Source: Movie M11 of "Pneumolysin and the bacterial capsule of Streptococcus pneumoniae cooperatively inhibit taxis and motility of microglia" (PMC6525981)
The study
The authors expose mouse microglia, in acute brain slices, in mixed cultures with astrocytes and as isolated cells, to lysates of Streptococcus pneumoniae. They compare wild-type bacteria with mutants lacking the toxin pneumolysin, the polysaccharide capsule, or both, and examine microglial movement and shape.

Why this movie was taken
It is one of a set on isolated primary microglia (from newborn C57BL/6 mouse cortex, >98% pure), filmed without astrocytes under mock treatment or with each lysate. Here the lysate is from wild-type strain D39, which has both capsule and pneumolysin, at the equivalent of 20 million CFU/ml, in serum-free medium. Single panel, transmitted light, greyscale; no fluorescent marker. Frames are 30 s apart, 120 frames, so about 1 h; the paper counts time 0 as the first image after the challenge, so there is no pre-treatment period. No clock or scale bar is visible in the frames supplied; the exact microscope used for this movie is not certain.

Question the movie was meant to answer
How, if at all, do the shape, membrane activity and position of isolated microglia change over time in wild-type D39 lysate?

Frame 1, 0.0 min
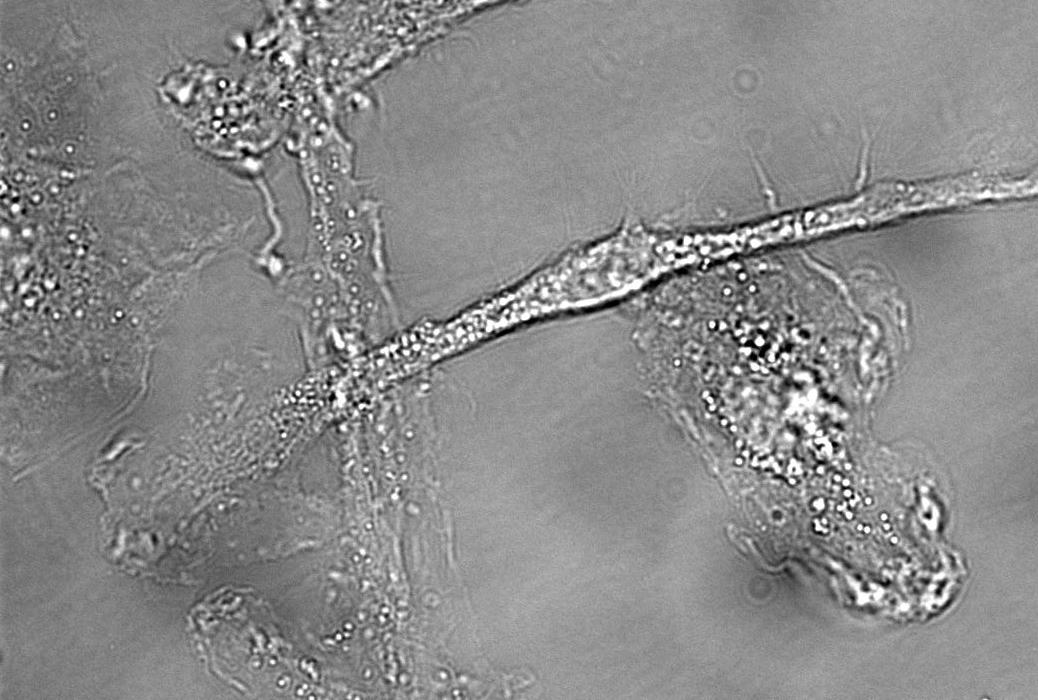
These are isolated mouse microglia, the brain's resident macrophages, growing on a flat surface without astrocytes. They explore by actin-driven extension of lamellipodia, ruffles and filopodia, pull the rear in by myosin contraction, and take up material into endosomes and lysosomes. The D39 lysate presents bacterial wall fragments and capsule, which microglia can sense or ingest, together with pneumolysin, which binds membrane cholesterol and, at sufficient dose, forms pores that let in calcium. The movie asks whether this mixture changes shape, membrane activity or position, but exposure has already begun, so this frame is not an untreated baseline.

The cells are still attached, spread and varied in shape. One is a taut spindle, its probable nucleus in the central swelling, with fine filopodia along its side and a thin, fanned-out end where it crosses a neighbour. Beside it, a broad amoeboid cell holds many refractile granules, probably lysosomes, phagosomes or lipid droplets, around its centre, while its far end is thickened into folds resembling ruffles. Another cell lies very flat, with a wide, thin margin. None shows the swelling, blebbing or collapse expected of overt lysis. Whether the folds are advancing or retracting cannot be told from one frame.

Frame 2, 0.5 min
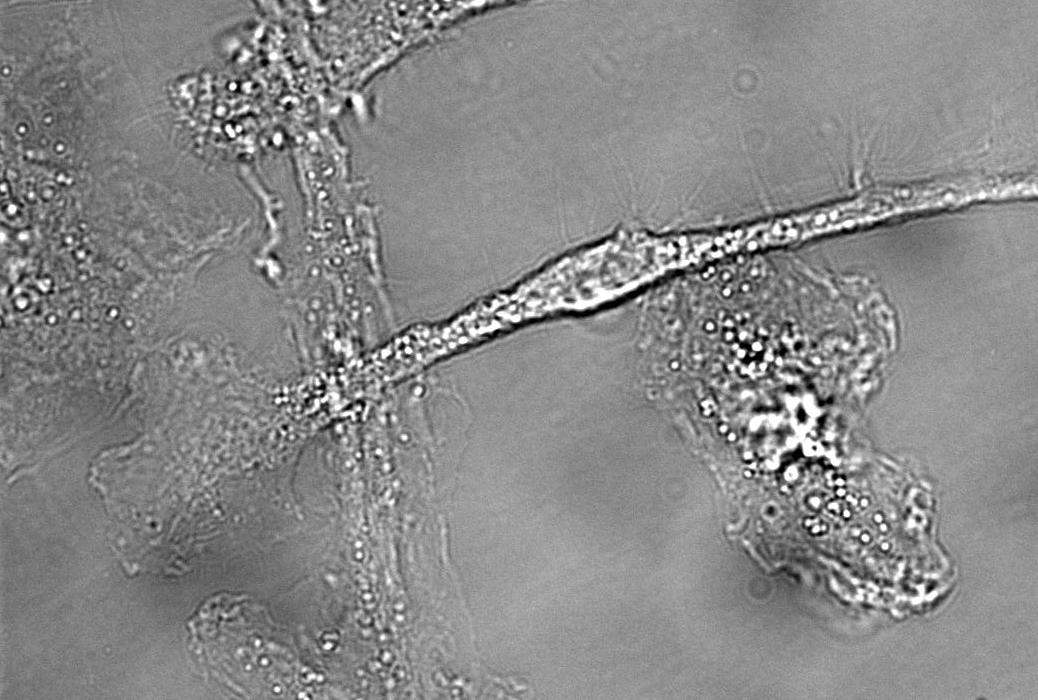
The microglia are remodelling their actin-rich margins within 30 seconds while their cell bodies stay in place, so the membrane is active but the cells are not yet migrating. In the broad amoeboid cell, the granular centre has begun to bunch up and turn more refractile, probably as cortical myosin gathers cytoplasm into a thicker mass. The granules of the cell beneath the spindle keep almost the same contrast, so a focus change is unlikely to explain it. The thin veil on its outer flank has drawn in slightly and folded, and the ruffled far end has also pulled back a little. This fits ruffling, in which actin pushes a sheet out and it then lifts and folds back.

At the spindle cell's fanned end, the thick folds have flattened into a thinner sheet with a clearer edge. The spindle itself remains taut. No cell swells or blebs, so there is no sign of overt lysis. Without a pre-treatment period, neither the ruffling nor the bunching can be attributed to the lysate.

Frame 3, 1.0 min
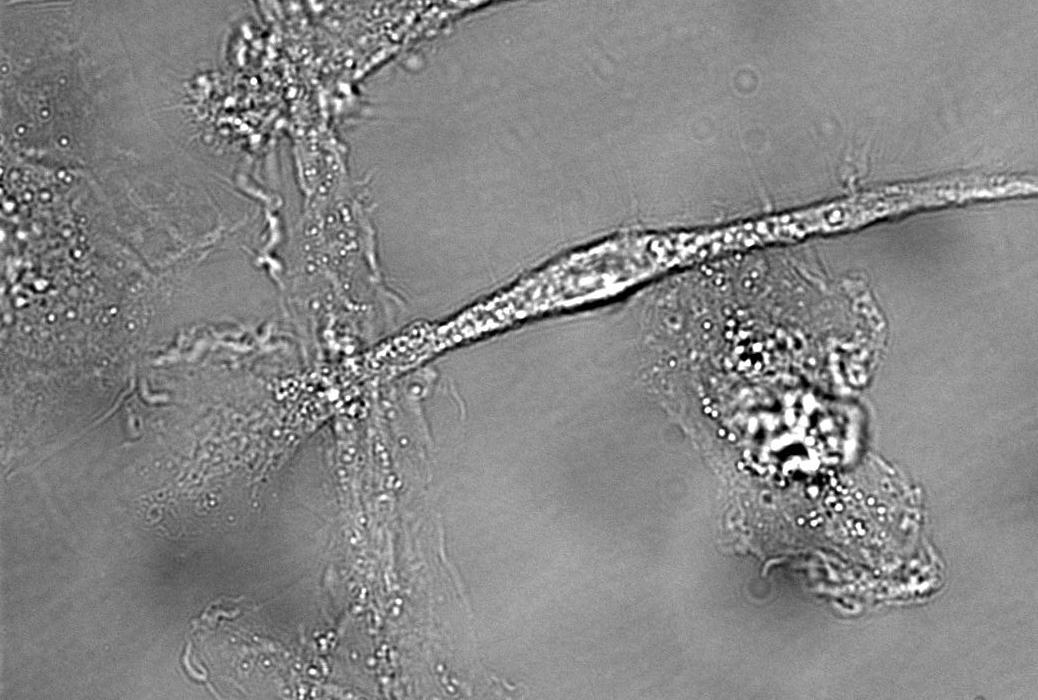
The microglia are now pulling in and folding their margins faster than they extend them, while the cell bodies stay in place. The spindle cell's fanned end has lost much of its thin outer sheet, and a thick, wavy ruffle has risen along one side. Probably actin-rich membrane lost its grip on the surface and was swept back by retrograde flow and myosin pull.

In the broad amoeboid cell, the far end draws back further and curls at its edge. Its granule-packed centre has become more refractile, and a smooth, rounded bulge now stands out at the waist. The centre has probably thickened as cortical tension pushed cytoplasm outward; the bulge could be a bleb or a smooth ruffle seen edge-on. Pneumolysin pores and calcium entry could cause blebbing, but so could ordinary contraction. The granules remain distinct and the thin margins persist, so the cell has not visibly lysed.

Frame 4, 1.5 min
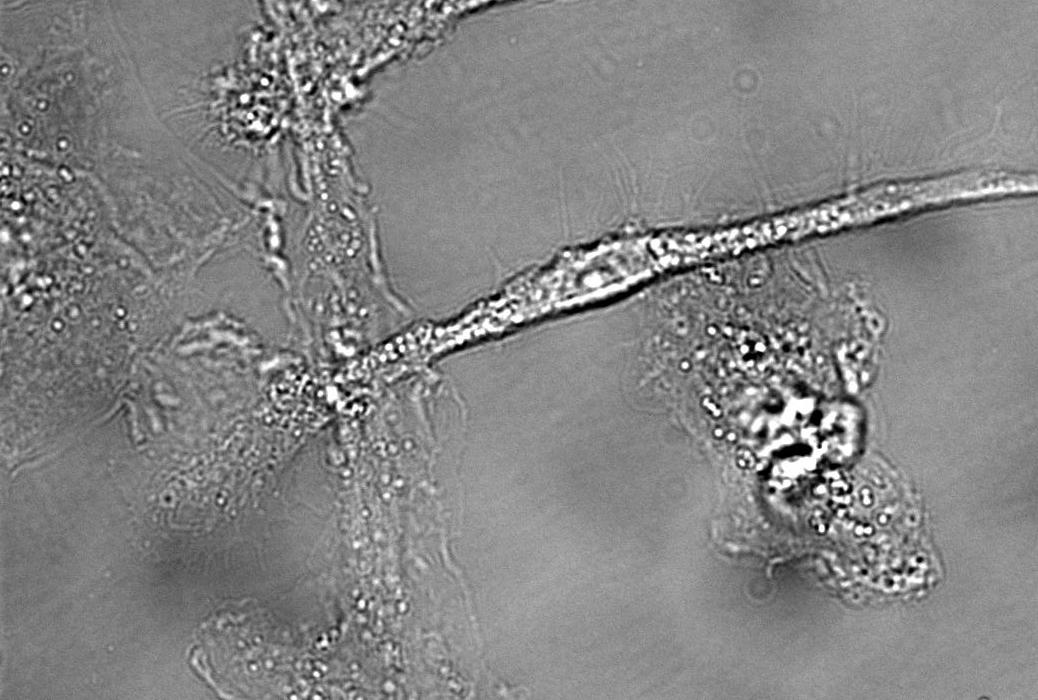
The microglia keep drawing cytoplasm inward, but the retraction is local, and some margins are holding or spreading again. In the broad amoeboid cell, the refractile centre becomes more compact. The waist bulge persists without clearly enlarging, and a second smooth, curved edge appears on the opposite, lower side of the centre. This suggests a thickened, rounded cell body under cortical tension. A bleb remains possible, but the bulge is not expanding progressively as a swelling cell would. At its far end, the thick ruffle has flattened and granules now lie close to the tip.

The upper cell's granular side lobe has pulled in to a rounder tuft, leaving fine radiating fibres that are probably retraction fibres still anchored to the surface. The spindle's upper edge has become knobbly and its filopodia stand out more, though focus may contribute. At its fanned end, the ruffle has bunched into a shorter arch. No cell has visibly lysed.

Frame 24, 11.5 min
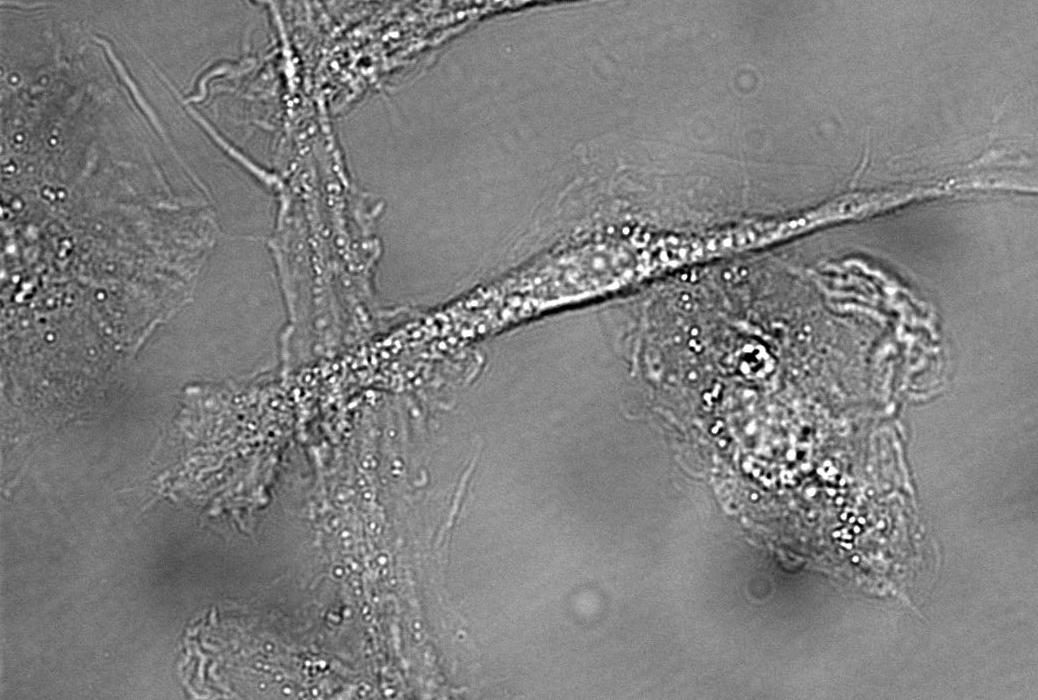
The broad amoeboid microglia has relaxed and spread again, so its contraction was a brief, reversible event, not the start of swelling or collapse. The recovery is quick: the waist bulge sinks by 2.5 min, the lower bulge by 3.0 min, and the refractile centre is as flat as at the start by about 5.5 min. From about 3 min, thin sheets grow from both flanks and cover the waist by 6.5 min, probably as actin assembly and new adhesion overcome cortical tension. A dark, round body, probably a fluid-filled vacuole, shows within the centre from 3 min and has shrunk by 8.5 min; its origin is not resolved. Granules then ring a paler central area, probably the nucleus. Since about 9.5 min the outer margin has risen into stacked folds beside the spindle, consistent with active ruffling, which in macrophages can feed macropinocytosis.

The spindle cell has exchanged part of its fan for membrane along its body: the fan's side ruffle is gone, while a faint veil has grown among the filopodia since about 5 min. The upper cell's tuft has been absorbed, leaving a thin branched process. The cells remain granular and attached, without visible lysis; sublytic pneumolysin effects and normal exploration both remain possible.

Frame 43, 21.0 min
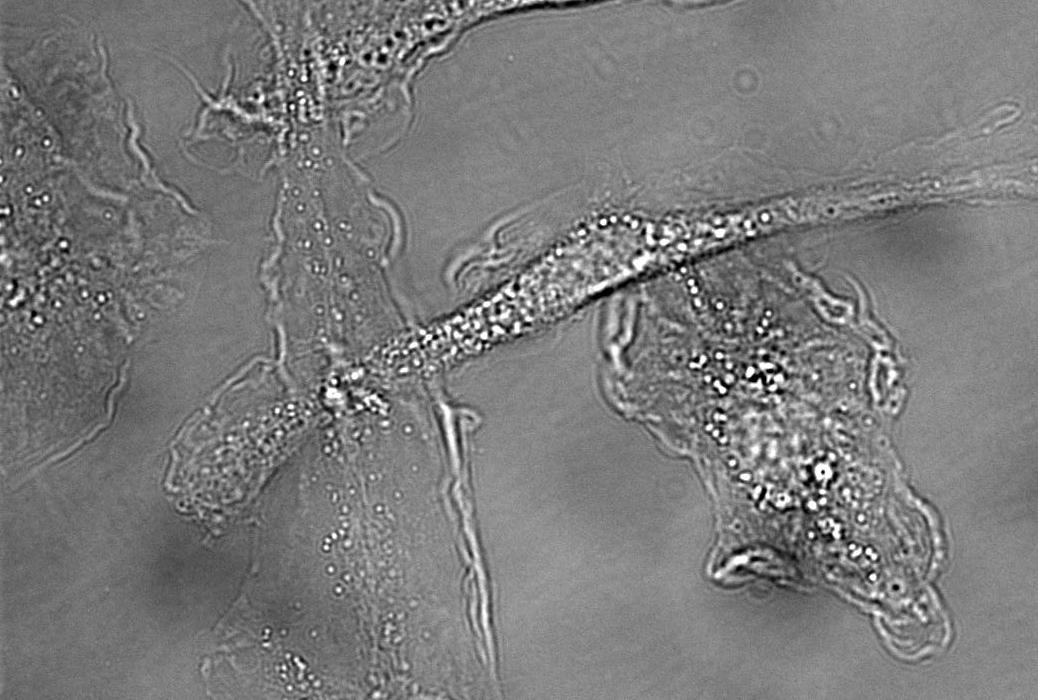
The microglia now build broad, ruffled lamellipodia around much of their margins, while their bodies stay in place, so membrane activity has spread without migration. The broad amoeboid cell's stacked folds have shrunk to a narrow rim. New ruffles line its opposite flank, a fold curls up along its lower edge, and a clear lobe extends beyond its old tip. The lobe's internal folds and persistence over the last 1.5 min favour an actin-driven sheet over a bleb.

The cell beneath the spindle has widened into a flat sheet with a long folded edge. The spindle's fan has narrowed to a club, its granules bunched at the crossing, while a new ruffle grows along its body in the last minute. The flat cell's edge has also thickened, though focus may sharpen it.

Rac- and Arp2/3-driven branched actin probably underlies this. In neuronal cells, sublytic pneumolysin activates Rac and Rho, but normal ruffling could look the same. No cell has visibly lysed.

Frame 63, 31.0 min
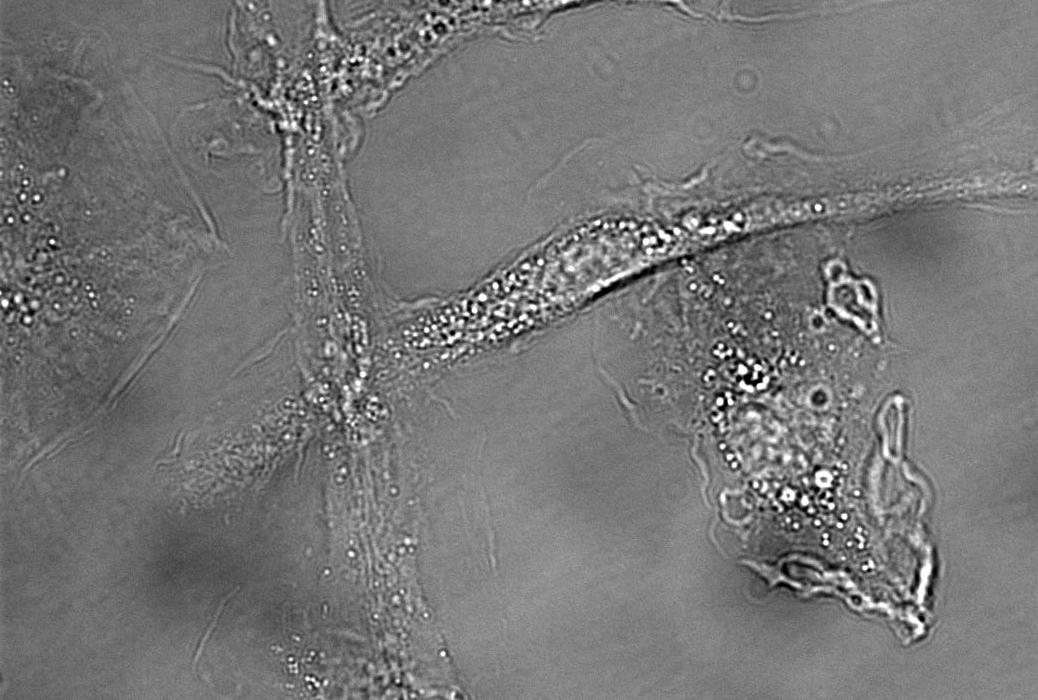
The amoeboid microglia has begun to turn edge ruffles into internal vacuoles, while broad lamellipodia have withdrawn in several cells. On its outer flank, two small folded loops in the rim round off into smooth rings between 21.5 and 22.5 min and separate from the edge. One then travels toward the nucleus, losing about a third of its diameter and darkening by 29.5–31 min; the other shrinks beside the upper fold. Loops that round up, detach, move inward and shrink are what macropinocytosis predicts: a ruffle closes on fluid and the vesicle then loses water and is carried in. Other folds do not follow this course: a long loop on the same flank stays open from 23.5 to 27.5 min and is gone by 28.5 min.

The cell now ends in a pointed, thickly ruffled tip. Its upper outer ruffle has condensed into a knot, and over the last minute another fold on the flank has curled into a loop.

The cell beneath the spindle has narrowed into a streaked column and lost its long folded edge, probably as myosin tension overcame adhesion. The spindle's club has thinned and its ruffle lies further along its process. The flat cell's margin is smoother and more angular.

The nuclear regions barely move and granules remain distinct, so this is still remodelling without clear migration or visible lysis.

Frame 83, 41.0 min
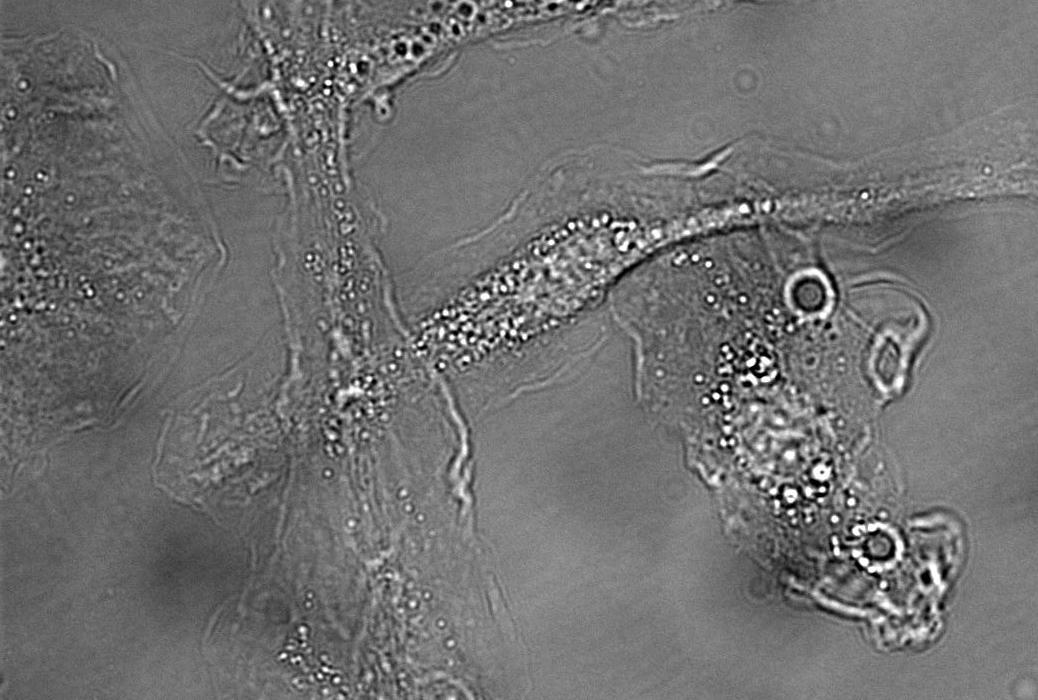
The amoeboid microglia has turned surface ruffles into two large fluid-filled vacuoles, and their making is visible step by step, which strongly favours macropinocytosis. Near the tip, a flank fold bends into a C from about 32.5 min, its open inner side closes by 35.5 min, and a round, smooth-rimmed vacuole stands there by 36 min. Beside the spindle, two parallel folds next to the old knot draw together and round up into a second vacuole at 37–37.5 min. In other macrophages most macropinosomes form in this way, when neighbouring ruffles collide (PMC8355319). Not every cup succeeds: on the concave flank a large looped fold stands from about 33.5 min, rounds up at 37 min, then breaks up and is gone by 38 min, so it probably failed to seal. A smaller ring from the same flank lies beside the nucleus by 34 min.

Both large vacuoles have narrowed only slightly by 41 min, and granules crowd around the one near the tip, perhaps lysosomes docking. Meanwhile a thin sheet on the outer flank extends and curls into a new loop within a minute.

The upper cell's dark vacuoles have also enlarged, the spindle's veil has broadened, its fan has re-spread a thin edge, and the column has widened, so the earlier withdrawal was temporary. The nuclear regions stay put, without visible lysis. The vacuoles could carry lysate in, but their contents are not labelled.

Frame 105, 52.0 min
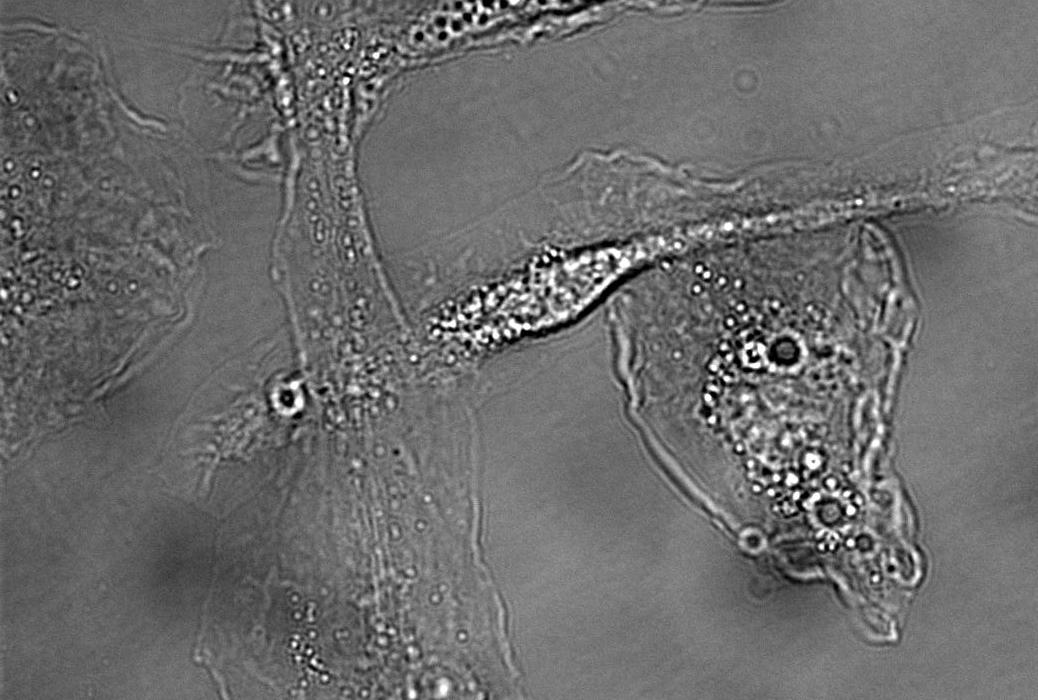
The amoeboid microglia now appears to be processing its two large vacuoles while it keeps ruffling. Both have moved inward and lie beside the nuclear region. The one nearer the spindle has lost about a sixth of its diameter since 41 min and sits against a granule cluster; the other has shrunk little and is still ringed by granules. This suits macropinosomes carried inward by dynein, losing fluid and meeting lysosomes, and argues against progressive swelling. Fusion is not resolved. Other folds fail: next to the tip vacuole, two compartments enclosed at 43–44.5 min join into one at 45 min and are gone by 46 min, and a ringed loop on the outer flank fades after 47 min. They probably never sealed and sank back into the surface.

The same cell has spread a sheet across its concave flank. Within the last 1.5 min, the sheet's faint edge thickens into one continuous fold, probably by lifting, while a small new ring forms at the fold's lower end and the opposite flank carries a long stack of ruffles.

The spindle's body, swollen and arched at 41–46 min, has become slimmer and more refractile since about 47 min, suggesting contraction, though its veil persists. At the base of its fringed fan remnant, a refractile knot that rose at 48.5 min has rounded into a small ringed vacuole or bleb. The column cell's lower part has broadened.

Nuclear regions have barely moved and granules stay distinct, so remodelling continues without migration or visible lysis.

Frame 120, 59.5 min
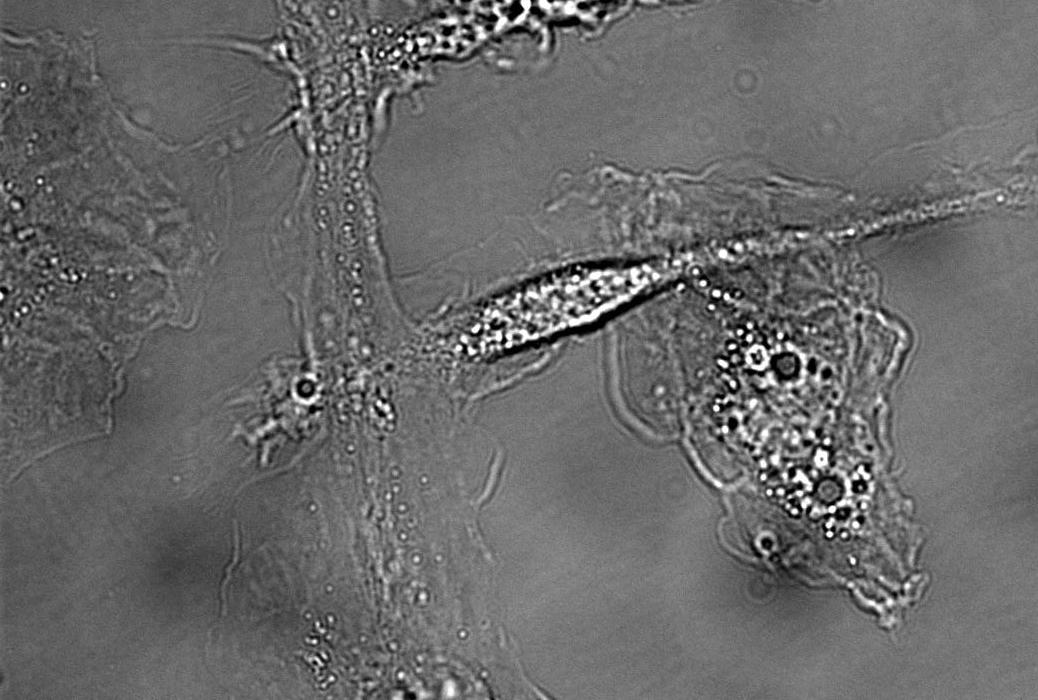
The microglia are still remodelling at the end of the hour, so exposure to the lysate has not stopped their actin machinery. In the amoeboid cell, the upper half of the concave fold has crumpled and flattened by about 56 min, while its lower half remains to the end. Where the upper half stood, a faint rounded sheet creeps out from 58 min and its rim thickens by 59 min, then holds its size. This favours a new lamellipodium whose edge lifts, though a bleb cannot be excluded. The two large vacuoles stay granule-ringed without clear further shrinkage, so the processing suggested at 52 min gains no new support.

The spindle's body has become smoother and more compact and has shifted slightly along its axis, away from its fan remnant, probably by myosin contraction. That remnant ruffles again, and the ringed body at its base persists with a dark, round centre, which favours a vacuole over a short-lived bleb. The upper cell has thickened and is now packed with dark vacuoles. It sends out changing loops along its lower edge, either curled ruffles or small blebs; calcium-driven contraction is one possible cause.

No cell has migrated far or visibly lysed. Microglia in the companion mock-treated movie also ruffle throughout the hour, so ruffling alone cannot be assigned to the lysate.

